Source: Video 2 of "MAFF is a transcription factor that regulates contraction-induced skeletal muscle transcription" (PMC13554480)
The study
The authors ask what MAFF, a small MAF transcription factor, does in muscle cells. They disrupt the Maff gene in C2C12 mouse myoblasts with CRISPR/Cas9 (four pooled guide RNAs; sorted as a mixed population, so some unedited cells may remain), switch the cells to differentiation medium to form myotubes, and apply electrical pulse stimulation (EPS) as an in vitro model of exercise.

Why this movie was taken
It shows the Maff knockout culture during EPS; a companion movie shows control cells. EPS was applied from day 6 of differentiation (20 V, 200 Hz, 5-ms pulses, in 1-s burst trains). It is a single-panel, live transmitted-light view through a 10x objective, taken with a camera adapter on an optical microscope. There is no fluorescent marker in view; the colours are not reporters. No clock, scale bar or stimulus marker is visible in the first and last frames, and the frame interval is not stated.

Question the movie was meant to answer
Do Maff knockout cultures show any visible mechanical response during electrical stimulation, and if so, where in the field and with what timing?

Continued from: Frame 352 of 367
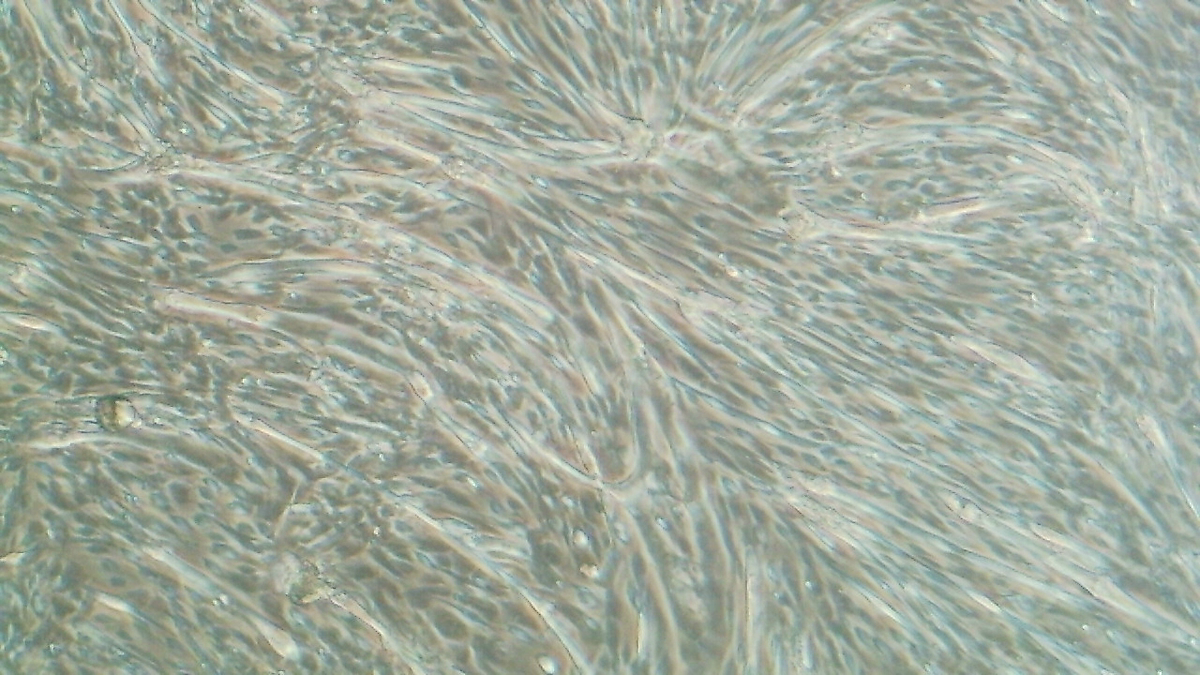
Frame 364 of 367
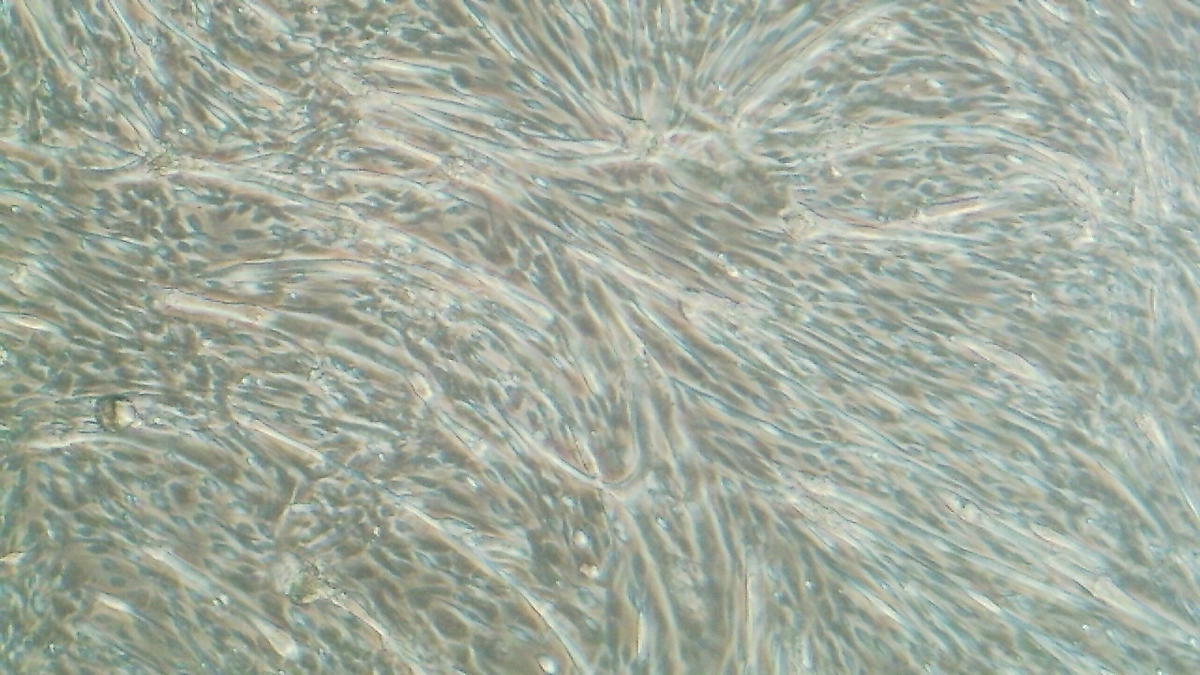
The knockout sheet rests for most of this interval and begins another contraction at its end. At frame 364 the diagonal bundle reaches about three quarters of its usual shift, its far end draws back along its axis, the cells at the larger focus slide, and the curved ridge in the patch beside them spreads into the broader form. Fibres on both sides of the culture move in the same step.

This is the tenth onset, 39 frames after the last. A shift short of the full displacement fits a rising phase caught early, as calcium release is still loading cross-bridges.

The regular return of the same pull in the same fibres makes independent random twitching very unlikely and favours pacing by the pulse train, although a steady spontaneous rhythm cannot be excluded without a stimulus marker. Many fibres, including the steeper ones below the bundle, stay still, so the response belongs to part of the sheet. Whether MAFF loss limits it depends on the matched control.

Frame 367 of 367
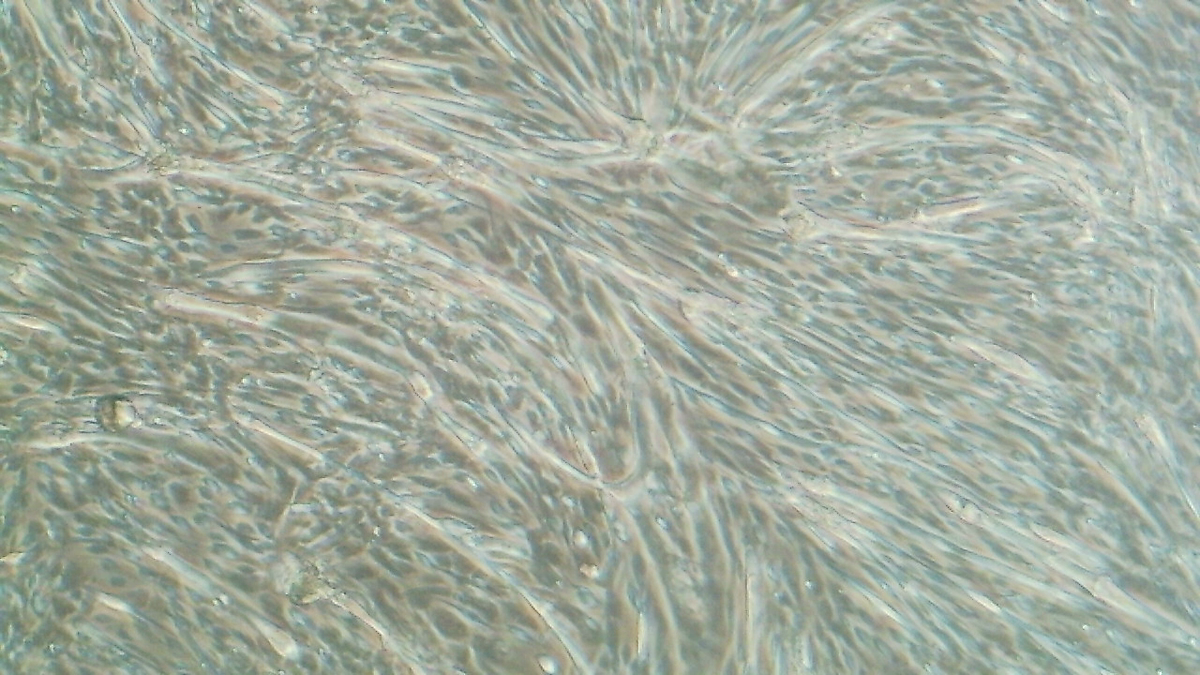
The knockout sheet ends in the middle of a contraction. Over these last three frames the diagonal bundle, the cells at the larger focus and the broad, pale form of the patch between the foci keep the shift reached at frame 364, and no release is seen. The hold is too short, and covers too few new camera images, to show whether the pull would deepen as in earlier cycles. The aligned fibres below and beyond the second focus stay in place, as they have throughout.

Across the movie, part of this Maff-edited culture contracts about once every 40 frames, in ten synchronous pulls with full relaxation between the completed ones. Excitation, calcium release, working sarcomeres and relaxation must therefore be present in a scattered set of myotubes. Many neighbours do not visibly shorten, through poor activation, immature sarcomeres or firm anchorage.

The movie does not report the pulses or which cells are edited, so pacing by the stimulus is inferred and a weaker response through MAFF loss would need the matched control.

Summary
Part of this Maff-edited C2C12 sheet contracts rhythmically. Ten pulls begin near frames 6, 44, 83, 128, 166, 203, 242, 287, 325 and 364 (with faint take-up already at 280 before the eighth), about 40 frames apart. Each holds for roughly 6–13 frames, and each completed pull is followed by full relaxation.

The movement is not confined to one patch. The diagonal bundle shifts sideways and its far end draws back along its axis. The cells at the larger convergence focus slide, the patch between the foci changes from a narrow resting ridge to a broader pulled form, and separate fibres on both sides of the culture move in step. About 8% of the field moves measurably, mostly by about a thousandth of the field's width. The steeper fibres lower in the sheet, the broad pale fibre, the short straight fibres, the rounded cell and the aligned field beyond the second focus show little or no movement.

Repeated calcium release, cross-bridge pulling and SERCA-driven relaxation in a scattered set of myotubes would explain this. The file also refreshes its image every 40 frames, but the refresh step alone moves nothing, and fibres shift in different, repeatable directions, so the contraction is real.

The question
Answered for response, place and rhythm. The knockout culture shows a small, synchronous, repeated mechanical response at about twenty places, strongest in the diagonal bundle and around the larger focus. It rests at frames 1, 31, 115, 156, 239, 312 and 352; it is pulled at 6, 51, 89, 128, 166, 210, 248, 287, 325 and 364–367.

The control movie beats with the same period, about 40 frames. A shared rhythm in two cultures, and joint movement of unconnected fibres, strongly favour pacing by the stimulator. Without a pulse marker or frame rate, the link to the 1-s bursts is still inferred. In these two fields the control moves more: about 12% of the area, with the largest displacement nearly three times as great. One field of each cannot show that MAFF loss weakens contraction, and unedited cells may contribute here.

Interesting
1. Separate fibres start together, within one camera image (about six frames). Onset intervals vary from 37 to 45 frames, largely because images are that sparse, so the variation need not be biological. I am confident of the rhythm, fairly confident of pacing. Test: record pulse times at a higher frame rate, switch EPS off, and change the burst rate.

2. Moving and still fibres lie side by side. The still ones could be immature, unexcited or nearly isometric; the moving ones could include unedited survivors. I am confident of the pattern, unsure of the cause. Test: image calcium and traction force together, then stain sarcomeric actinin and genotype the same cells.

3. The pull neither fades nor grows over ten onsets, and the patch often recovers before the bundle. Stable repetition suggests calcium is reloaded each cycle; the lag could be slower relaxation in the bundle or a stiffer load. I am confident of the persistence, moderately so of the lag. Test: high-speed calcium and displacement imaging, with and without partial SERCA inhibition, in several fields of knockout and control.

